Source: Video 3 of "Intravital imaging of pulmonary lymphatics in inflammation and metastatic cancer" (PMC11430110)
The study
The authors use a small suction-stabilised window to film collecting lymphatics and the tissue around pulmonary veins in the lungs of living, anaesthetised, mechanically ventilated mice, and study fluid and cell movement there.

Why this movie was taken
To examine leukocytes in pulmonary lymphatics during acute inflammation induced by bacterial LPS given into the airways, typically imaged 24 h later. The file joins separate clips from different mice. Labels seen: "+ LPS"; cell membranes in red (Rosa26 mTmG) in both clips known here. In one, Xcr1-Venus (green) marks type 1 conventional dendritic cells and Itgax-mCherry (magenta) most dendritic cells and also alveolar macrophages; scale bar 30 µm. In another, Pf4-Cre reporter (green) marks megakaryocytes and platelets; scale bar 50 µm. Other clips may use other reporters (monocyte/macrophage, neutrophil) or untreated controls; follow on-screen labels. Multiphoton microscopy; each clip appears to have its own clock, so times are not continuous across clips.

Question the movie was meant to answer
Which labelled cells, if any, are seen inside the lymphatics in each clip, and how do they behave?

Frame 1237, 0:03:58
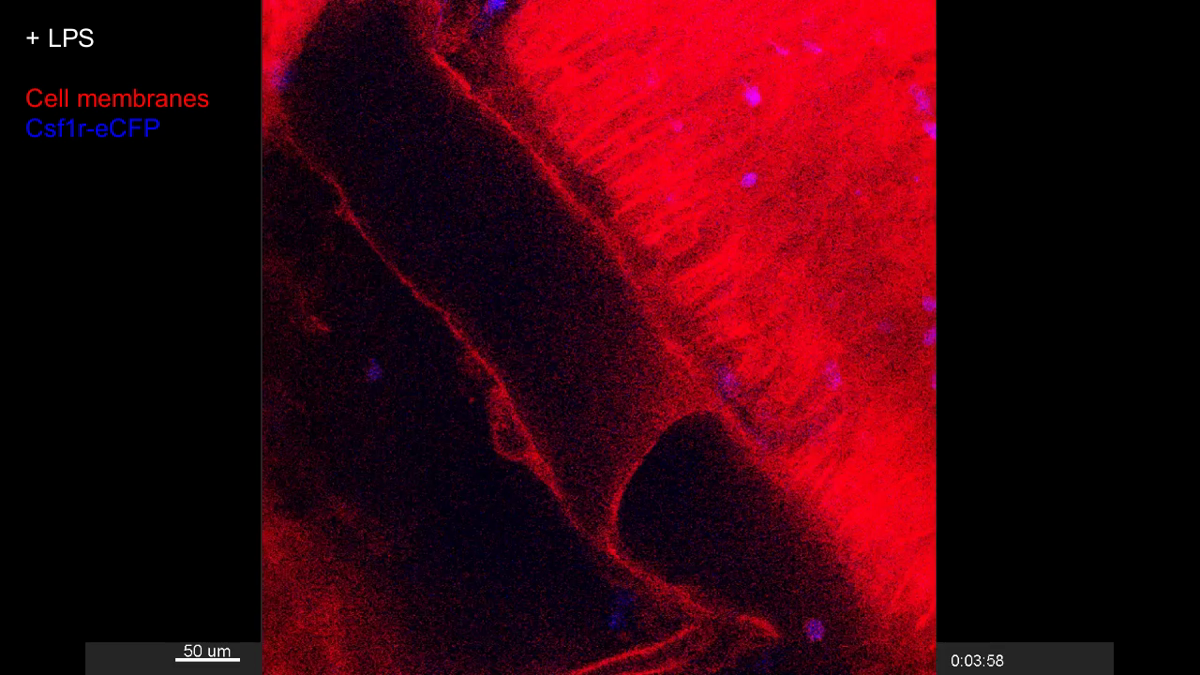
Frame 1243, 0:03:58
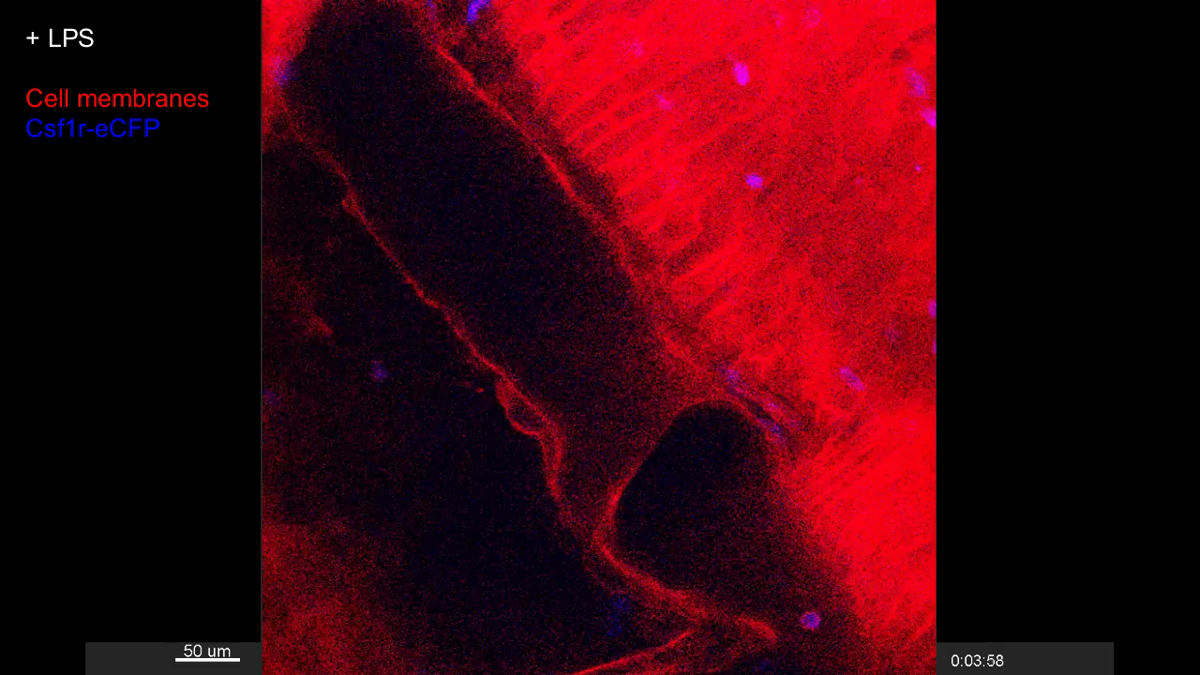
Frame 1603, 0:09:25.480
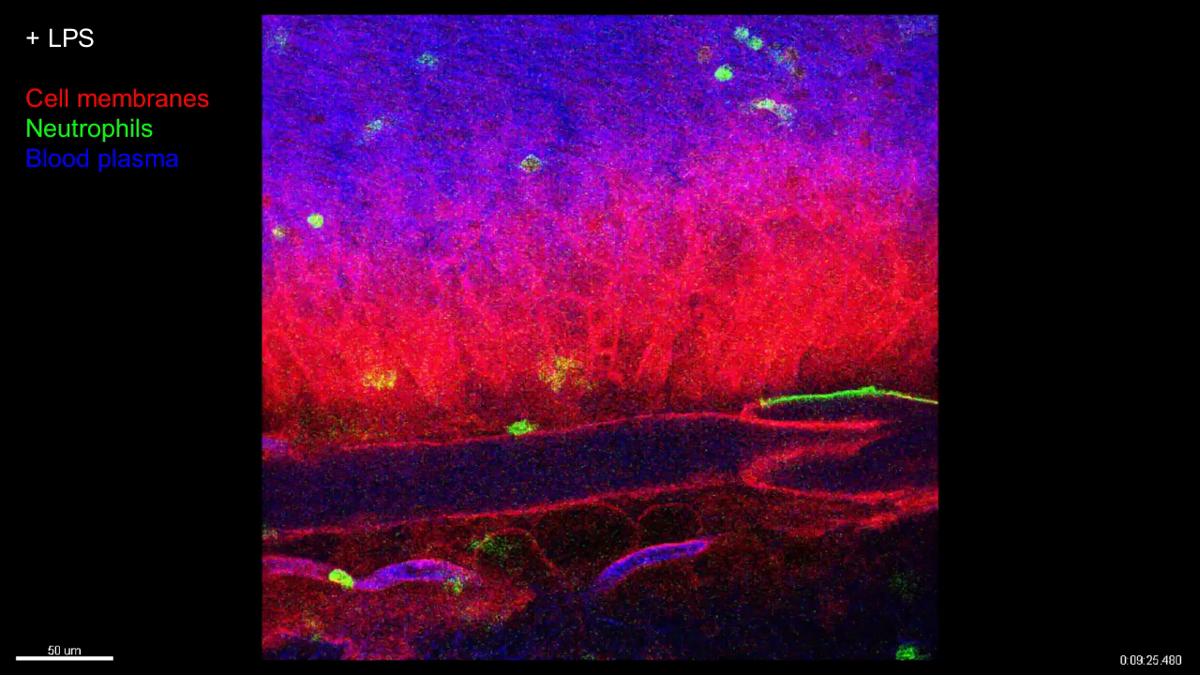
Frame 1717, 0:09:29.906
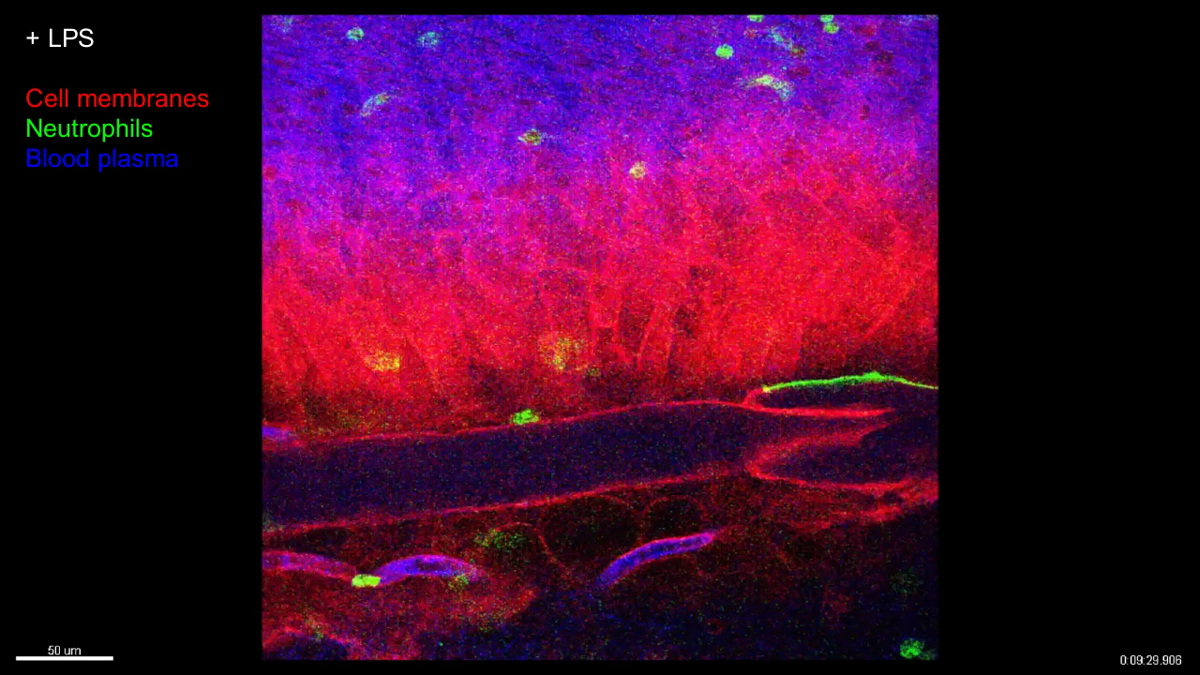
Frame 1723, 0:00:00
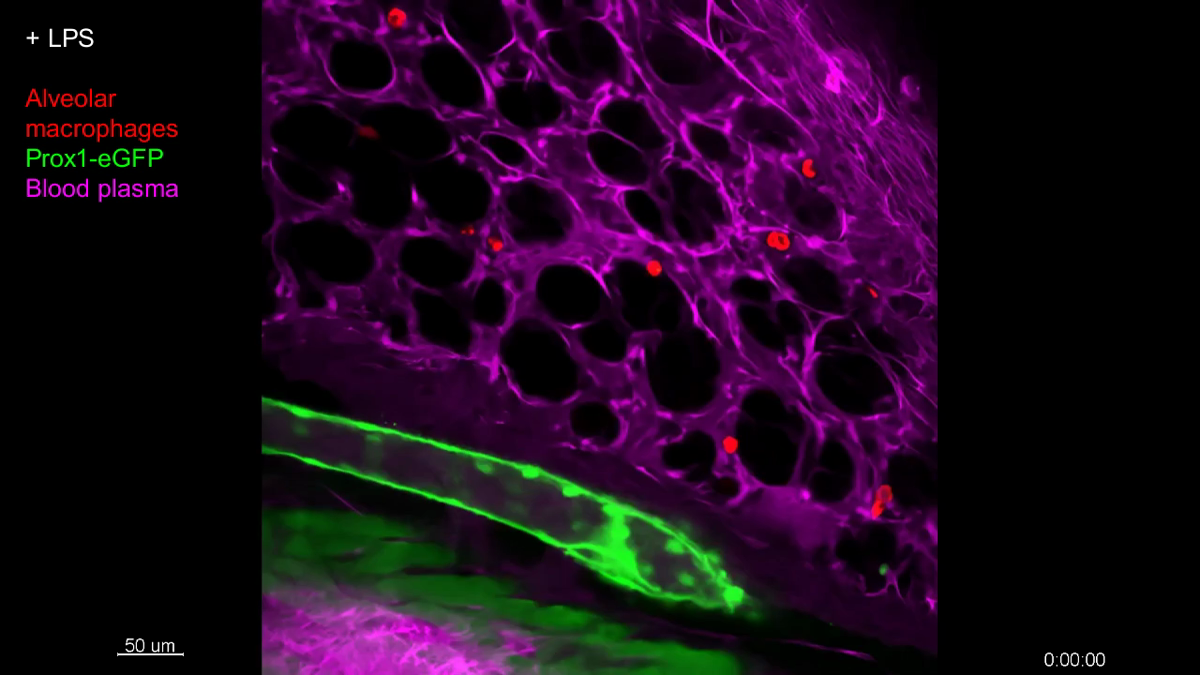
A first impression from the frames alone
A neutrophil lags at the lymphatic wall, then leaves in a backward step. Frames show the neutrophil surging in, creeping at about 11 µm/s while reporter-negative cells overtake it, then lying about 40 µm upstream and farther from the wall within about 0.2 s. Near-wall lymph is slower, but so large a lag followed by abrupt departure fits rolling or brief tethering, then release during flow reversal. Rolling on the luminal side of a collecting lymphatic is much less described than rolling in venules. One cell only, so this is inference.

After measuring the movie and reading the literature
Neutrophil rolls along lung lymphatic, then lets go
In an inflamed mouse lung, one neutrophil riding the lymph slowed sharply at the lymphatic wall while other cells overtook it for about six seconds, then came off the wall in one backward step; the authors already describe such rolling.

First, the limits. This is one neutrophil in one clip. The test that would separate adhesion from slow near-wall flow, a free particle at the same wall distance, could not be run: a search of the clip found no such cell, and no beads or blockers were filmed.

Lymph in this vessel, 24 h after LPS, surges toward the valve and swings back with each ventilator stroke. The neutrophil first behaves like cargo: forward 14 µm, back 14 µm, then 89 µm in one 0.26 s interval. From 13.9 s it stays against the wall away from the vein, its centre 5 µm from the wall line, about one cell radius, and advances at 11.7 µm/s for over six seconds. Static neighbours move under 2 µm along the vessel after registration, so tissue motion does not explain it.

Two unlabelled cells passed in the same frames and both overtook it. In all three large surges the neutrophil moved only 5-11% as far. A parabolic profile predicts nearer half at that distance. Against this, in three of nine compared intervals its ratio was 0.35-0.6, much as flow alone would give, and its steps stay locked to the ventilator cycle: +4.7 µm on average in forward phases, close to zero in reverse. Intermittent tethering or loose rolling fits both facts; firm arrest does not. I put adhesive slowing at about 80%. Rotation and bonds were not seen.

Between frames 1471 and 1476 it goes 39 µm upstream while wall distance rises from 5.4 to 12.1 µm. Size and brightness match across the step, one source frame is missing, and it is gone 0.26 s later. The step falls in a reverse phase, but 15 of 33 intervals do, and the cell had ridden out about ten breaths. Cause is untested. The only comparable case, an annotated Csf1r cell in another clip, left the wall forward, which speaks against reversal being needed. The other three movies opened have no neutrophil label.

Rolling is the authors' own finding: they circled this cell and wrote that leukocytes roll on and adhere to lymphatic endothelium, citing this video; the journal version titles a video for it. Fig. 3 and Figs S1-S2 add no rolling data. A T cell rolling at about 16 µm/s in a dermal collector is already in print; neutrophil crawling in lymphatics is over 100 times slower. What is left is a measurement on one cell: its lag, its phase-locked steps and a single backward departure.

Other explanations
1. Pure near-wall slow flow, no adhesion, about 17%. For: contact with the wall, phase-locked steps, flow-like ratios (0.35-0.6) in 3 of 9 compared intervals. Against: ratios of 0.05-0.11 in 3 of 3 large surges, and its own earlier 342 µm/s. It may have sunk toward the wall out of plane; no matched-distance control exists.

2. Two different neutrophils at 1471 and 1476, about 10%. For: one source frame is missing and the cell is gone 0.26 s later. Against: matching brightness and area; no other neutrophil in the lumen later in the clip except an edge object at 1641; the first would have to leave forward in a reverse phase.

3. Tissue motion or splice, under 2%. Static cells stay within 2 µm in x and the clock is continuous.

4. Reversal as the cause of release, about 20%. For: 1 of 1 release falls in the reverse window. Against: 15 of 33 intervals do too, so chance is about 45%; it rode out about 10.6 breaths first; the Csf1r cell left forward.

5. Active crawling, under 3%. Published neutrophil crawling in lymphatics is 4-6 µm/min, more than 100 times slower.

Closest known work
PMC11430110 (opened) and PMC11837973 (opened by passages): same movie, reported as rolling and adhesion. Left over: lag measured against free cells, phase-locked steps, and one backward departure.

PMC8161367 (opened by passages): review reporting a T cell rolling at about 16 µm/s in a contracting dermal collector. Similar speed and vessel class; differs in cell, organ and driving force.

PMC5347029 (opened by passages): neutrophils crawl on the luminal wall of cremaster lymphatics at 4-6 µm/min, ICAM-1/MAC-1 dependent. Same cell and surface; slow active crawling.

PMC4479041 (not opened, abstract only): neutrophils leave skin by lymphatics, CD11b and CXCR4 dependent.

PMC6440485 (not opened, abstract only): DCs and T cells arrest in lymphatic capillaries.

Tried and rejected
Matched-distance free cells: searched the whole clip and found none usable. Repeated or spliced frames: none in the clip. Drift: removed and checked on static cells. Ventilator period: 0.3325 s fitted better numerically but looks like a sampling alias; within 0.4-0.9 s the best is 0.602 s, about 100 breaths/min, against 125 in Methods. The phase result also holds at the Methods rate (0.48 s, p 0.01), so it does not settle the period. Retrieving the missing source frame failed. Automatic tracking of the Csf1r cell was too patchy for a speed. A literature search for release on flow reversal gave only general catch-bond and adhesion papers.

